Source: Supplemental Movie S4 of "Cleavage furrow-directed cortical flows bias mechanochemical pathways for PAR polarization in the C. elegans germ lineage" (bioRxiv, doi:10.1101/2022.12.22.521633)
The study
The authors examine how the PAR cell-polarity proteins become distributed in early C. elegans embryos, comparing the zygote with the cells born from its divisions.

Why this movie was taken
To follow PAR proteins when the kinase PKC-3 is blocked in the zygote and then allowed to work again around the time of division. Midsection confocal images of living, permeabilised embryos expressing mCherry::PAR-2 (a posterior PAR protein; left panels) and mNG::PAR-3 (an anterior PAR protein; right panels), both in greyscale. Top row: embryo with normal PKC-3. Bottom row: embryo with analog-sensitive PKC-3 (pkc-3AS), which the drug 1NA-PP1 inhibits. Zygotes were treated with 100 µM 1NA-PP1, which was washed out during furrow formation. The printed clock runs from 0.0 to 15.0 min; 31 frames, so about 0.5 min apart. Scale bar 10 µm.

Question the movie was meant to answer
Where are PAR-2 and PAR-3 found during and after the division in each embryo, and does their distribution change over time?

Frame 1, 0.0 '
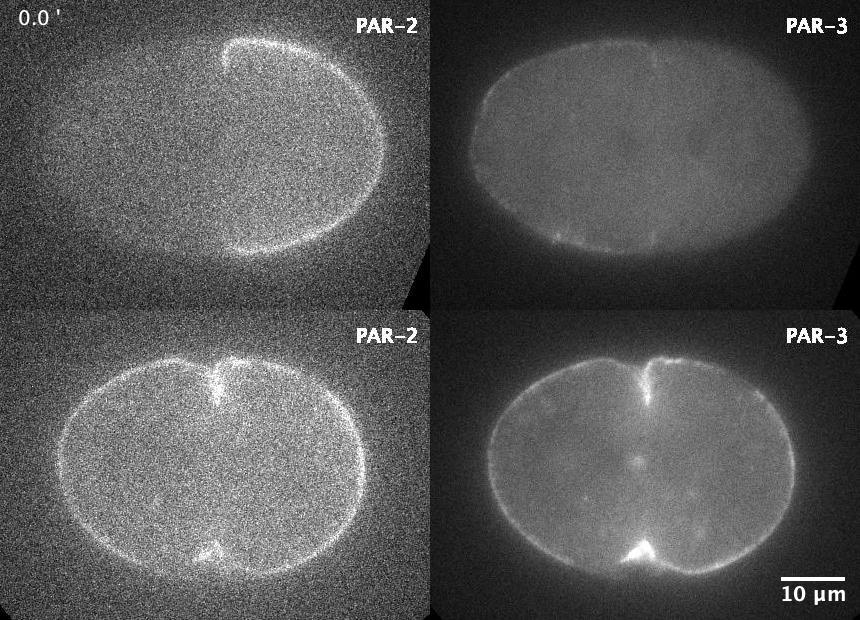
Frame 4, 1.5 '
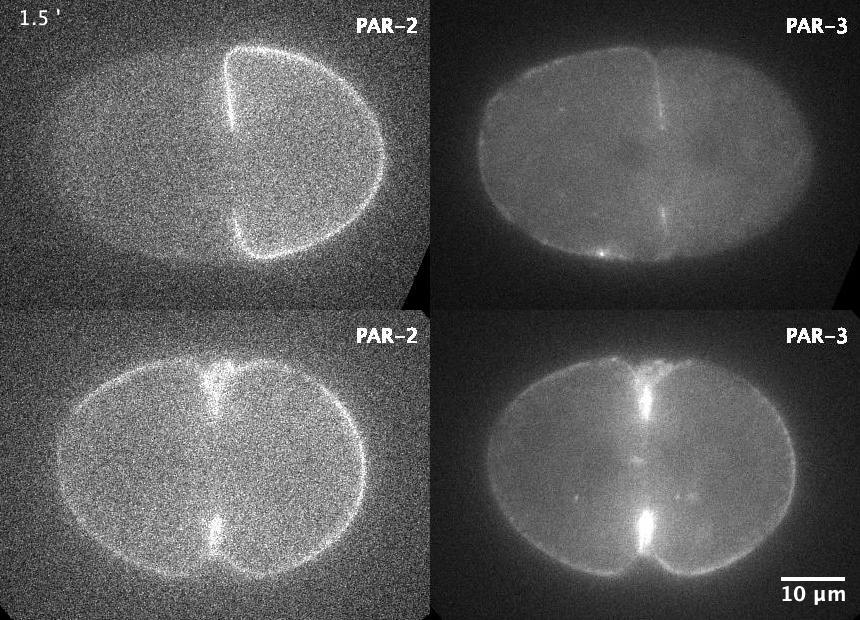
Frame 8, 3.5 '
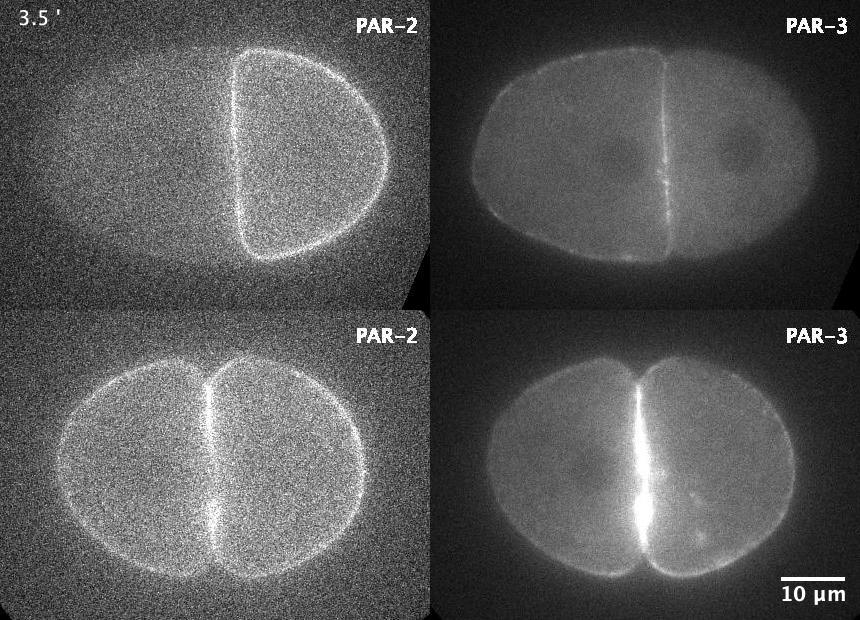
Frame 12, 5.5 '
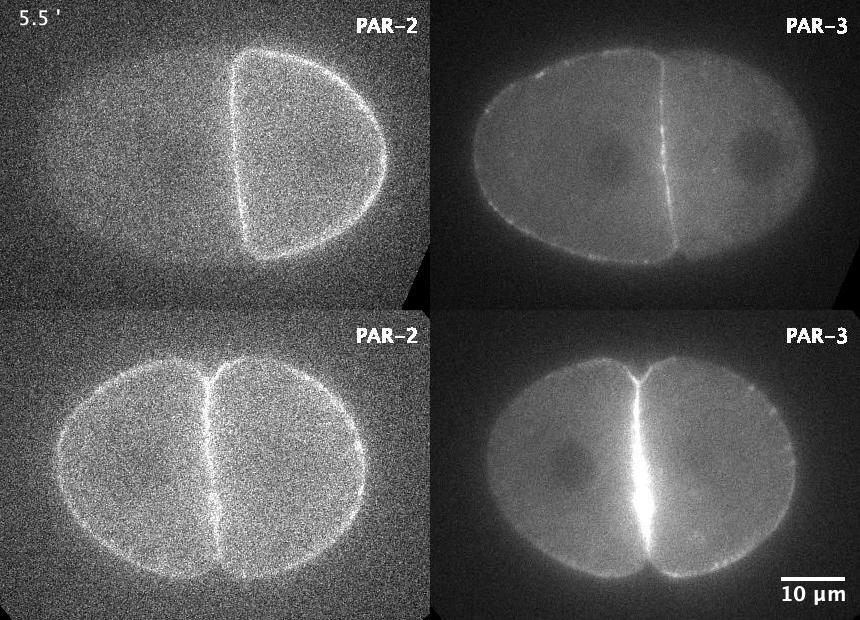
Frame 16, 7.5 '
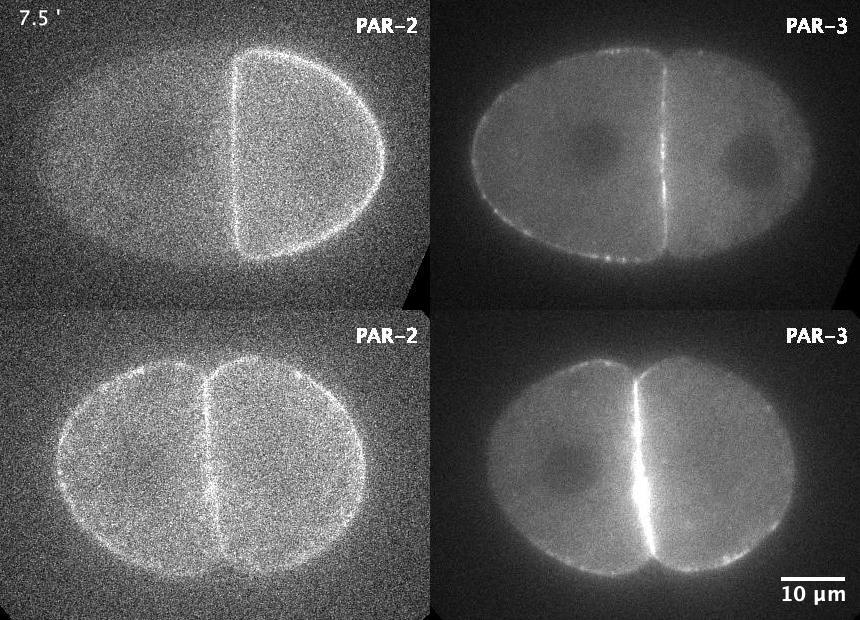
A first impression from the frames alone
PAR-3 is gathered into the furrow minutes before PAR-2 leaves, so the future polarity axis is laid down before exclusion is visible. Seen: PAR-3 builds up in both furrow arms from 0.0 to 2.5 min while the outer cortex dims. PAR-2 shares the contact until about 5.5 min and only clearly declines from about 7.5 min. Each daughter later puts its PAR-2-poor side where PAR-3 had been delivered. Inference: cytokinetic cortical flow may write a spatial cue during inhibition, and recovering PKC-3 later reads it out as exclusion. Every division would then give its daughters an axis at right angles to the new contact, even from an unpolarised mother. Membrane doubling adds signal but does not explain the outer loss or the PAR-3 over PAR-2 preference.

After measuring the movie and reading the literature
Division furrow marks where daughters' polarity will form
In one worm egg whose polarity was switched off with a drug, the dividing furrow gathers the protein PAR-3 at the new wall between the daughters several minutes before PAR-2 leaves that wall, which is what the movie's authors themselves report and explain.

The test that would settle cause, blocking furrow flow alone before washout, cannot be run from these movies and was not found in the pages read. What follows is one pkc-3AS embryo, two daughters, plus the authors' counts.

A worm zygote whose polarity kinase PKC-3 is blocked divides into two equal cells carrying PAR-2 and PAR-3 all round. The reader saw PAR-3 gather in the furrow first and PAR-2 leave the new contact later. This is real. Contact PAR-3 rises from 41 to 95 grey levels between 0 and 3 min, with its peak clipped, while outer PAR-3 fades. PAR-2 also enters the contact, peaks near 3.5 min, and falls to 80% at 6.9 min (5.2-8.0) and half at 8.7 min (8.1-9.8). Outer PAR-2 rises meanwhile, so bleaching does not explain the loss.

Two membranes side by side brighten any contact, about 2.2-fold for a membrane marker. That could account for PAR-2 on the right, but not for PAR-3, whose pole signal is near zero while the contact saturates. Along the outer cortex too, arcs holding PAR-3 at 2-3 min end poorest in PAR-2 (rho -0.88 and -0.95).

Some results cut the other way. PAR-3 was already in the furrow at the first frame. The mother still had twice as much PAR-2 at one pole. PAR-3 at 0-0.5 min did not predict the left daughter's pattern. PAR-2 on the left is enriched beyond membrane doubling.

The authors report all of the main finding. They describe PAR-3 moving in with the furrow in this movie, show a kymograph of what appears to be this embryo, and report mirror polarity in 8 of 8. They supply the membrane control, cluster tracks and flow-sensitive PAR-2, show that PAR-2 needs the kinase to polarise, and propose the general mechanism. A companion paper explains why flow should favour PAR-3: stabler membrane binding. Polarisation after washout was also known.

Two trims to the inference. Washout came soon after furrowing began, so most visible build-up follows it. And the delay need not be kinase recovery: the control embryo shows a matching delay, within about 1.8 min, and normal P1 clears PAR-2 about 3.5 min after cytokinesis in the authors' six embryos. But pkc-3AS is somewhat slow even without drug, so recovery is not excluded.

Seen: order and place. Untested: cause. Furrow, midbody and contact coincide, and the authors concede other sources are difficult to exclude. Low score, because it is already reported.

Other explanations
1. Two abutting membranes and blur. FOR: PH contact is about 2.2-fold the pole, enough for PAR-2 on the right. AGAINST: PAR-3 vanishes from the poles as the contact rises; PH is not enriched at the furrow tip. Under 5% as the whole cause for PAR-3.
2. Local recruitment or retention of PAR-3 at furrow, midbody or contact. FOR: same place; persists long after ingression. AGAINST: simultaneous outer loss, cluster tracks, PAR-2 4mer. The authors say other mechanisms are difficult to exclude fully. 15-20% as main cause.
3. A contact or midbody signal orients the daughters independently of PAR-3. FOR: not separable here. AGAINST: isolated P cells cited as polarising randomly to contacts; PAR-2 loss tracks PAR-3 off the contact (correlation, one embryo). About 25-30%.
4. Residual zygotic polarity. FOR: right pole had twice the left's PAR-2 at 0 min. AGAINST: the left daughter polarises the opposite way; early PAR-2 does not predict final PAR-2. About 5%.
5. Slow drug removal sets the delay. FOR: washout kinetics unknown; pkc-3AS in solvent alone already polarises later than control by roughly 2 min by eye (Figure S4). AGAINST: the wild-type-kinase embryo in this movie has a matching delay, but only to within about 1.8 min at 80% and 0.8 to 1.4 at half. About 20%.
6. Bleaching, focus or clipping. AGAINST: outer PAR-2 rises while contact PAR-2 falls; cytoplasm stable. Under 3%.

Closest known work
Nearest: the source preprint itself (opened): same observation and same inference; nothing of the main finding is left as new.
PMC9391946 (opened): pkc-3AS zygotes divide symmetrically and PAR-2 polarises after washout. Same drug and reversal; differs in washout after cytokinesis, polarisation 'typically in at least one blastomere', no PAR-3 imaged.
PMC10238861 (passages opened): stable membrane binding, not tighter cortex coupling, lets flow segregate PAR-3 better than PAR-2. Explains the preference; zygote, not furrow.
PMC6776615 (passages opened): later embryos, PAR-3 retained at selected contacts; no washout.
PMC2791883 (abstract only): mirror-symmetric divisions in zebrafish.

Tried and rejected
First outer-cortex tracing failed at top and bottom because the edge search ran off the panel; redone with checked outlines. No duplicate frames found. Membrane doubling tested with PH: rejected for PAR-3, not for PAR-2 on the right. My earlier wording that both embryos run 'on the same clock' was narrowed after bootstrapping: differences of up to about 1.8 min are not excluded, and contact thirds vary from 4.5 to 8.1 min in pkc-3AS and 4.3 to 7.7 in control at 80%. PAR-3 at 0-0.5 min as predictor failed in the left daughter. Six literature searches before the last and a check did not return a journal version or a separate test of furrow flow in this assay.

